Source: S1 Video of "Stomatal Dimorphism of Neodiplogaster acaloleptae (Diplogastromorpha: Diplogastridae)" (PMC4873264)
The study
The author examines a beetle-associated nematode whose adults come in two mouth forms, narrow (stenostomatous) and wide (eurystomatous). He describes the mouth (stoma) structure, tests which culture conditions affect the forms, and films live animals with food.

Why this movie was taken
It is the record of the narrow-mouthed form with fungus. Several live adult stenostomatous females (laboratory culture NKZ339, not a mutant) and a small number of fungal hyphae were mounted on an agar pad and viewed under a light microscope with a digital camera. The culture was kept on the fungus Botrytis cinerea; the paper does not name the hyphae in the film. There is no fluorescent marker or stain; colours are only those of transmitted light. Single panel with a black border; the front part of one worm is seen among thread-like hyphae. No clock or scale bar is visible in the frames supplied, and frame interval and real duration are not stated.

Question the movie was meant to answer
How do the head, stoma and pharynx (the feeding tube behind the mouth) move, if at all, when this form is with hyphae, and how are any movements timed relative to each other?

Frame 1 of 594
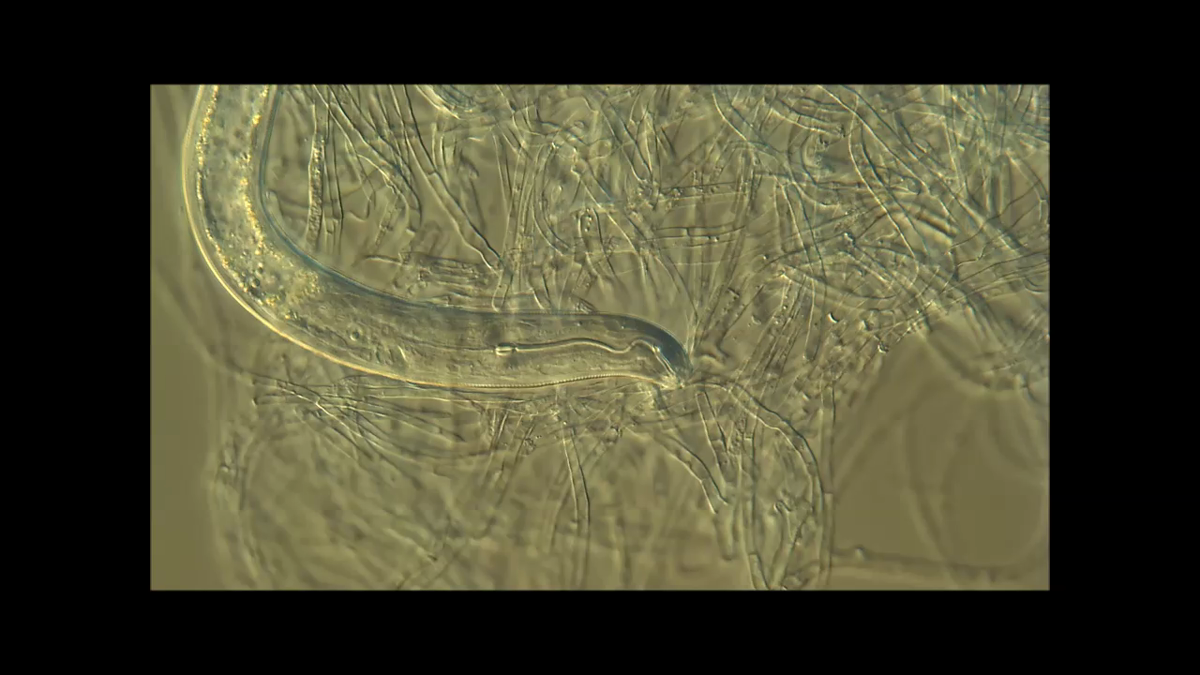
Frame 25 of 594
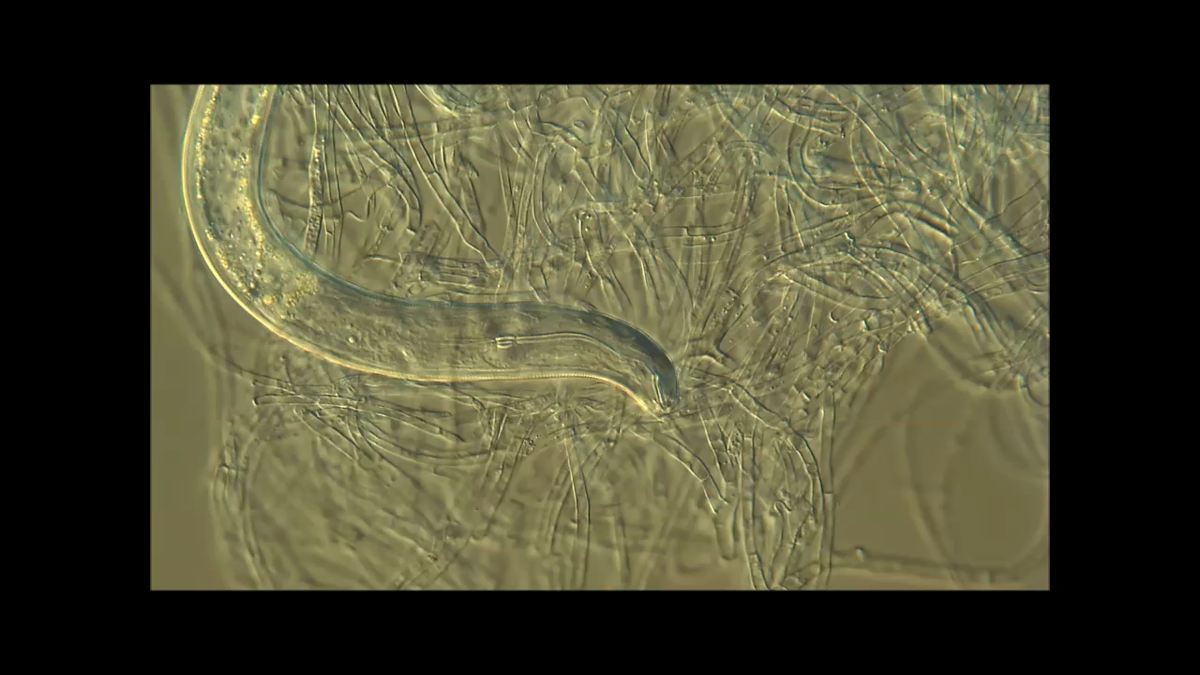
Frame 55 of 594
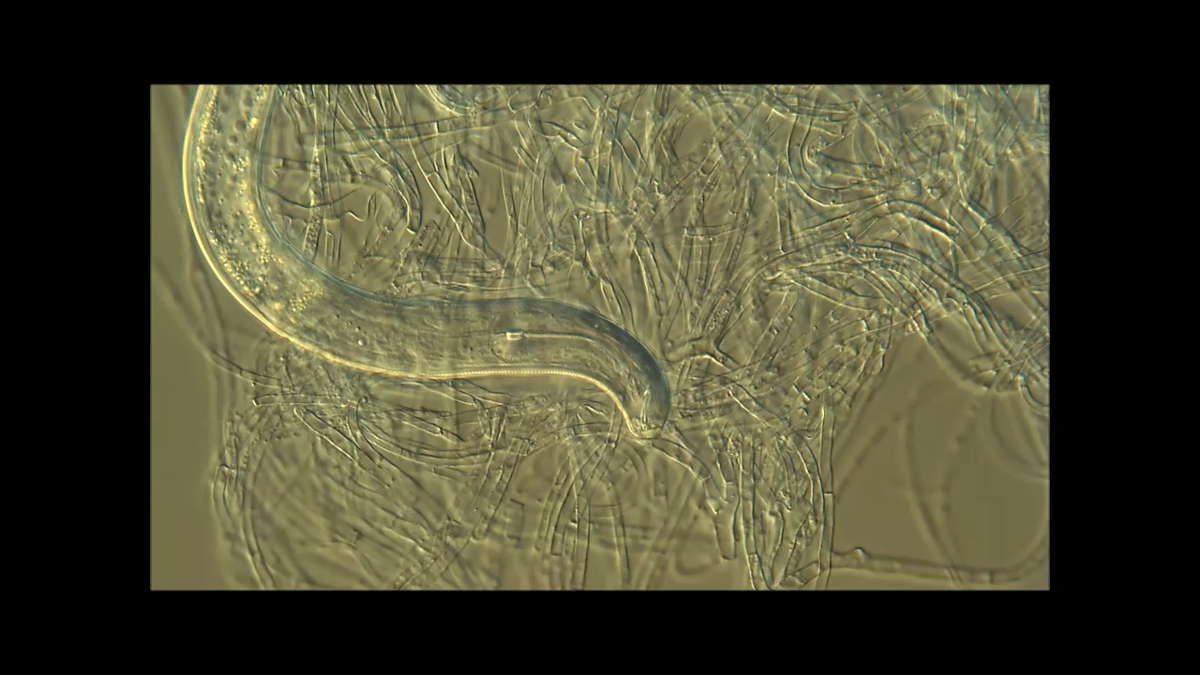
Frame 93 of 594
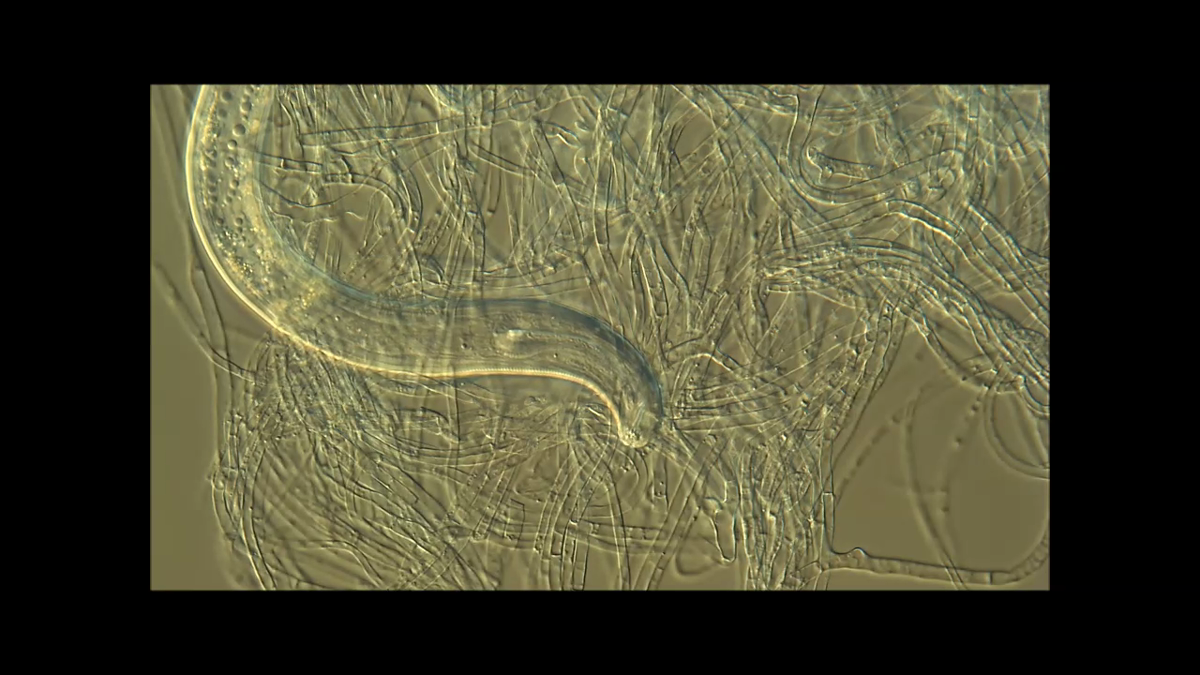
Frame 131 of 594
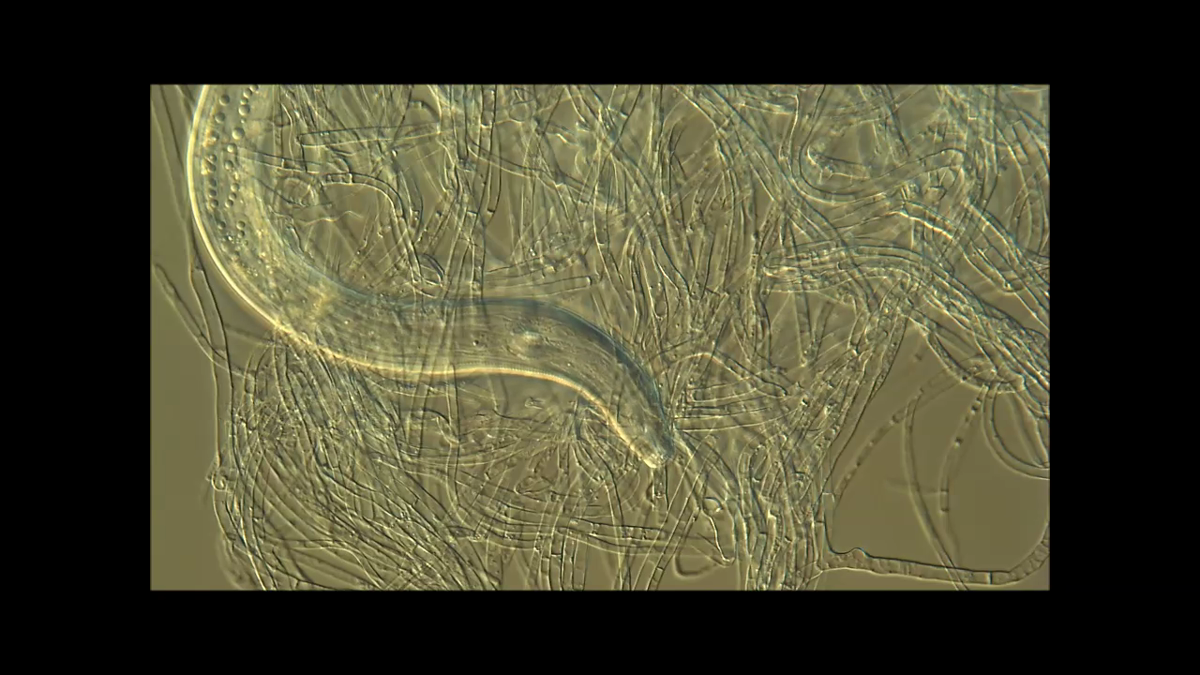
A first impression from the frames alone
Stoma protraction has two parts: a sustained push that starts a bout and a small stroke with each pump. Seen: at the start of bouts 1 and 2 the stoma rods move clearly toward the lips while the head outline is nearly still. In bout 2 (57 to 61) this begins a few frames before the wide bulb opening (60 to 62), and at 540 it precedes the opening at 543. Within bouts a smaller shift accompanies each opening, within about a frame. Established: diplogastrids have no tylenchid-type stylet with long protractor muscles. Inference: something must still push the stoma forward. One option is that radial muscles shortening across a nearly constant-volume pharynx lengthen it and push the stoma out. A slow, held component would then position the stoma and a fast one would work it against the hyphal wall. Arcade or body-wall tissue pulling on the stoma remains possible.

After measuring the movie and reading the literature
Worm's throat bulb recoils as its mouth advances
In two filmed narrow-mouthed worms, each measured feeding stroke that pushed the mouth parts forward came with the throat bulb shifting back in most cases, and during runs of pumps on fungus the mouth parts stayed partly forward between strokes.

Three limits come first. The length of the curved lumen was not measured, muscle was not blocked, and bulb position had no worm-fixed reference. So the cause is untested, and the counts come from two animals, one per film.

This worm has no long-muscled stylet, yet it must drive its mouth rods at a hypha. The first reader saw a held push plus a stroke per pump. In 3 of 3 bouts measured in S1 the stoma steps forward and stays partly forward between pumps, with a ripple at bulb openings. The head tip was not nearly still in bout 2: of 14 px, 8 belong to the lips and 6 to the stoma. The cleanest strokes are in frames 525-542, where lips shift little within a stroke and the base moves about 3.5 px.

Whether the hold is a separate state is open, about 50%. Only bout 2 separates it from slow relaxation: 6.8-7.2 px mid-bout against 4.3 and 3.6 after the last pump. Bout 1 is blurred by head movement, and in the last bout the stoma does not retract, with the head bending. In S2, on a dead nematode, it returns to or near rest after 4 of 5 strokes and stays forward after one. The early start occurs at 3 of 3 S1 bout starts, but also in 3 of 4 single S2 strokes, so it is not a mark of a bout-opening push.

The more useful result is mechanical. As the stoma goes forward the bulb goes back: 3 of 3 strokes in S1 frames 525-542, 5 of 5 in S2, where both bulb edges shift, but cleanly in only 4 of 8 later S1 openings. The lumen behind the stoma is bent at rest and straightens on protraction. A pull from the front should draw the bulb forward; a lengthening procorpus pushes both ends apart. I put that at about 70%, as inference.

The source paper already names procorpus extension in the Fig 3 legend and reports a stoma held open in some feeding. Its Discussion says extension of the procorpal tube was not observed in this genus, which sits badly with both films. Bulb recoil, the hold on fungus and the small lead were not found in the passages I read there or in related papers. This is a new case of a known kind, of modest interest, best tested by tracing lumen length at fixed focus and higher speed.

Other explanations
1. Incomplete relaxation against a mechanical stop (about 40% for the held part). For: S2 return takes about 4-5 frames, S1 bouts 1-2 pump about every 5 frames, and bout 2 retracts at once after its last pump. Against: mid-bout relaxation stalls at 6.8-7.2 (bout 2); forward position without pumps in S1 f583-594 and S2 f65-69, both with head movement or focus uncorrected. A linear sum of equal strokes fails, as the first stroke is several times larger.
2. External pull by arcade or body-wall tissue (about 15%). For: would also straighten the bent lumen; lips advance 8 px in bout 2. Against: a pull should draw the bulb forward; no forward bulb shift was seen with a stroke in the 3 + 5 cleanest strokes. The 2 failures and 2 unreturned shifts in S1 f543-582 leave room for it.
3. Head tilt or focus only (under 5%). Against: f525-542, lip shift under 1.6 px in all and under 0.5 px within a stroke, base about 3.5 px. Head movement does make up 8 of the 14 px in bout 2.
4. Separate positioning command that starts before the pump (about 15%). For: 3 of 3 S1 bout starts lead. Against: same lead in 3 of 4 S2 single strokes; the small S1 strokes at 527 and 534 come with slight bulb opening. A front-to-back contraction wave is enough.

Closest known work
Nearest, opened by keyword passages: PMC4873264 (source). Same: protraction coupled to anterior pharynx opening, named procorpus extension, stoma held open in some feeding. Left as new: backward bulb shift, held position with a small stroke per pump on fungus, and a 1-3 frame lead. It also summarises Fürst von Lieven on Tylopharynx (two protraction steps, extending procorpal tube), the closest mechanism; that paper itself was not opened. PMC5677172 (opened, passages): Pristionchus predation at 50 Hz, pumping and tooth movement 1:1; no stoma protraction in the passages read. PMC8574906 (opened, passages): teeth attach to anterior-most pharyngeal muscles. PMC10119125 (opened, passages): Onthodiplogaster feeding on Botrytis, with movies; its feeding description was cut off and movies unseen, so a similar report is not excluded. PMC4791602: abstract opening only; tonic and phasic signals in C. elegans pumping.

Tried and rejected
Went against my reading: 2 of 8 later S1 openings show no bulb recoil and 2 more no return; the bout 1 return is mostly lip advance; the hold test is clear in 1 of 3 bouts; one S2 stroke is followed by a hold; lead not special to bout starts; lips move 8 px in bout 2. Dropped: bulb rear edge in f568-581, where it jumped (474 to 491); body reference patch that moved with the pharynx; bout 1 lip track before f17; S3 kymograph. First correlation script failed, rerun in a check. In S1 f525-542 the correlation is also strongly negative at lags of 4 frames, as expected from few rhythmic strokes.

